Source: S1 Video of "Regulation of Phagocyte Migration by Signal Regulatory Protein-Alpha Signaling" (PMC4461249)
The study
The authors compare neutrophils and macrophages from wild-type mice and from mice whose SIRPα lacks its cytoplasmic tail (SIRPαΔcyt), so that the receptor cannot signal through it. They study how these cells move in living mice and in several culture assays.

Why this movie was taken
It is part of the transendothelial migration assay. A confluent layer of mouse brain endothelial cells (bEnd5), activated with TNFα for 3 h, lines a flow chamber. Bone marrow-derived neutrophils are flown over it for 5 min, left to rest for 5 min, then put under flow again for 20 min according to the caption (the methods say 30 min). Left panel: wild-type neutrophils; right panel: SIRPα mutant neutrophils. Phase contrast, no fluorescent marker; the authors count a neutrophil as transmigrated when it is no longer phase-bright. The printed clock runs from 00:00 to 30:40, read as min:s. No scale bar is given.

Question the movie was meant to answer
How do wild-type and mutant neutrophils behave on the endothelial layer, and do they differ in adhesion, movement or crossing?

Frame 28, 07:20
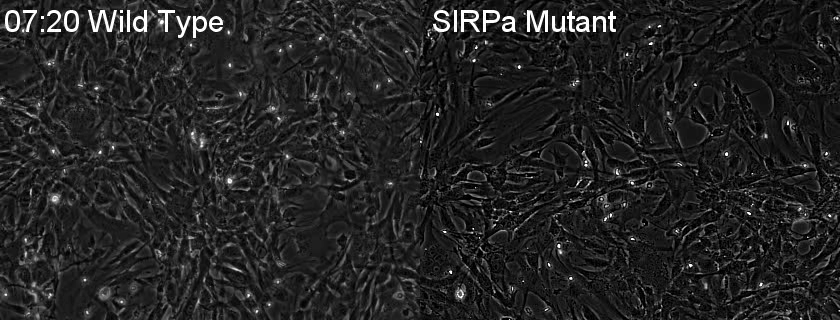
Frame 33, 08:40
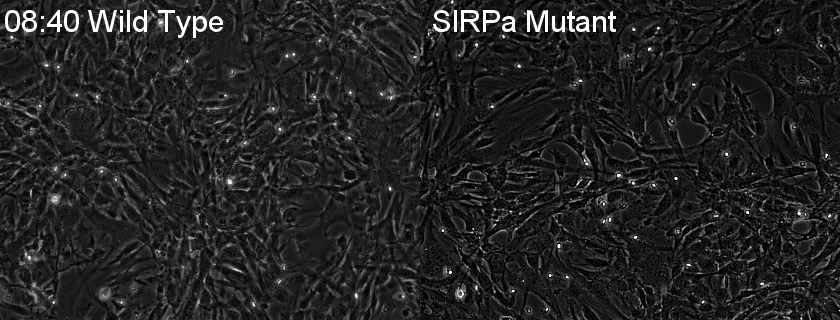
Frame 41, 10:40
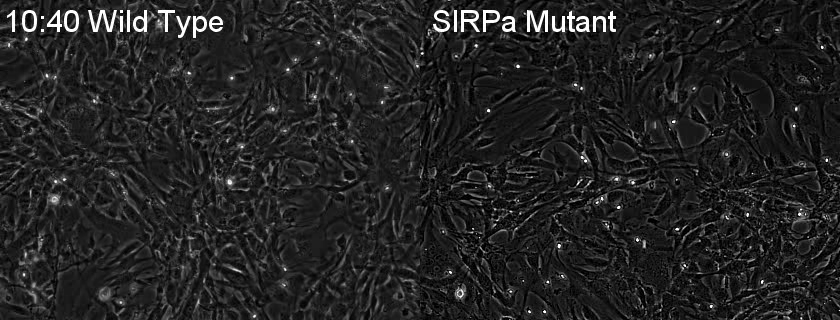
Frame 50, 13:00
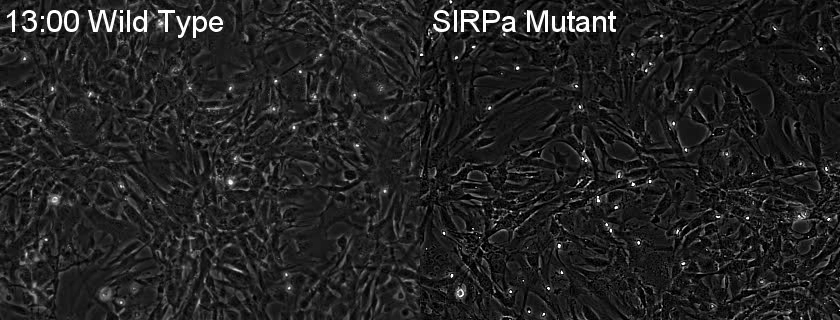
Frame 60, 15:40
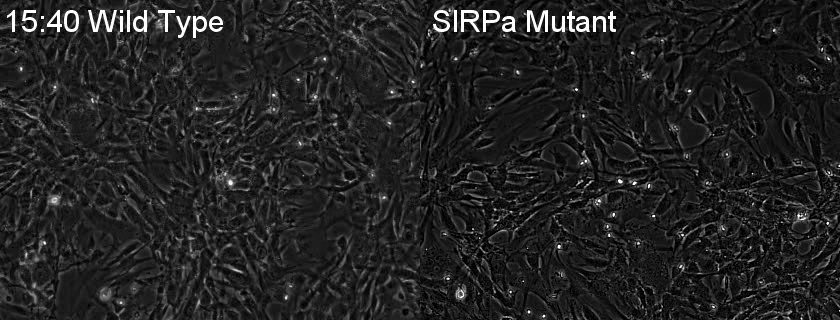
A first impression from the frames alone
A neutrophil that is fully dark for over seven minutes becomes bright again. Seen: a long-held mutant cell turns dark at about 07:00, stays dark with slight creeping, shows a bright edge at 14:40 to 15:00 and is compact and bright by about 16:00. The authors' criterion counts a cell that is not phase-bright as transmigrated, so this cell would change category depending on when it is counted. Inference: it either spread on top and rounded up or returned from beneath. Reverse transmigration is known from other work, but phase contrast cannot decide here.

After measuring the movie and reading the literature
"Crossed" neutrophils can turn bright again
Some mouse neutrophils on a sheet of vessel-lining cells go dark, the sign used to count them as having crossed the sheet, and minutes later turn bright again, so the count can depend on when one looks; whether they really crossed is untested.

What cannot be tested comes first. This movie has no depth and no junction marker, so it cannot show whether a dark neutrophil lies beneath the endothelium. My attempted substitute, whether the bright spot reappears off-centre, did not separate emerging from rounding up.

What is seen is that darkness is reversible. The source paper scores phase-contrast-negative cells as transmigrating and gives one percentage per genotype (Fig 2B). One mutant neutrophil is bright until 07:00, nearly all dark at 07:20, and creeps 11-12 pixels across the flow direction for about seven minutes. At 14:40 a saturated spot appears at its corner and grows from 2 to 10 pixels over two minutes while the dark area falls to background. Focus and drift are steady. No second cell lands; cells sweeping past leave it dark.

A return was seen in 5 of about 10 dark bodies reviewed by eye: 2 mutant and 3 wild type. So it does not need the mutation. Two are weaker: the second mutant cell brightens only in the last frames as sharpness falls, and one wild-type case is in a crowded field. Five wild-type bodies were not seen to return, and two ringed mutant cells were too ambiguous to count. The sites were hand-picked and the automatic census failed in the blurrier wild-type panel, so no rate or genotype comparison follows.

As to cause, I lean towards passage beneath an endothelial edge and back (about 50%, inference). The main cell goes dark at the end of what looks like a cell border and brightens at the tip of an endothelial cell with which it had merged, and one wild-type bright cell crosses over a dark one that survives. Flattening on top and rounding up is close behind (about 35%): darkening takes under a minute and one wild-type cell flips three times in about four minutes. Spreading in a bare patch is possible (about 13%), since the dark cells lie in smooth zones.

The passages read in the source paper mention no such return. The kind is known: PMC13403075 scores this same dark-to-bright change in monocytes under flow as reverse transmigration, and PMC4504024 shows neutrophils doing it in mouse venules. What is left is a caution for this assay: score how long a cell stays dark, and confirm its depth with dyed neutrophils and a junction marker.

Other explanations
1. Flattening on top, then rounding up: about 35%. For: dark core up to 39 px against an 8-10 px bright core; fast darkening; repeated flips in wild type; returns are common. Against: border-to-border path of the main cell; one bright-over-dark passage. Not excluded.
2. Spreading on bare substrate in a gap of the layer, then rounding: about 13%. For: main cell, second mutant cell and WT cell lie at the 8th-28th percentile of local texture. Against: faint lines cross the zone; flat endothelium looks the same. Not excluded.
3. Another neutrophil landing on or replacing the dark one: about 1% for the main cell; higher for WT (395,93), where bright cells are crowded.
4. Focus, drift or display: below 1% for the main cell. Sharpness is falling at f112-116, so the second mutant cell is weaker, although a new spot reaching 241 is not what defocus gives.

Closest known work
Nearest: PMC13403075 (opened): CD14+ monocytes on HUVEC under flow; phase-dark scored as abluminal, regained phase-bright/gray as reverse transmigration, after Bradfield 2007; TNF shortens the abluminal stay. Same: optical sign, flow, TNF. Differs: human monocytes, 120 min. Left as new: only the example in mouse neutrophils on bEnd5, in this dataset.
PMC4504024 (opened): neutrophil reverse transmigration in mouse venules with confocal depth; says it was illustrated in vitro by Buckley 2006 (not opened). Same: cell and proposed movement. Differs: in vivo.
PMC8167051 (opened): neutrophils crawl beneath endothelium, residing about 20 min; fits a 7-min stay.
PMC12091226 (opened): monocyte nuclei go bright to dim on crossing and no reverse transition was seen, static assay; a contrary case.
PMC3608600, PMC8202084 (opened): no match for phase or reverse terms.
PMC8284598, PMC7753044 (abstracts only): reverse transmigration in aged mice; return to brain vessels.

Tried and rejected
Automatic census: unusable as a rate; it catches the main cell (f30-57) and the second mutant cell in two pieces, but also static endothelial shadows, and the strict version finds 1 WT against 18 mutant tracks while WT dark bodies are plain by eye. Off-centre test: does not separate emergence from rounding. Texture test for gaps: inconclusive. Left out as ambiguous, dark centre inside a bright ring: mutant (798,130), bright f36-42 between two dark spells, and (434,117), bright to f35, mostly ringed f36-86, bright from f87. Not counted as returns: WT (188,133), (195,188), (252,298), (170,222), (48,112). Tracker output after f60 follows background; late positions read by eye.

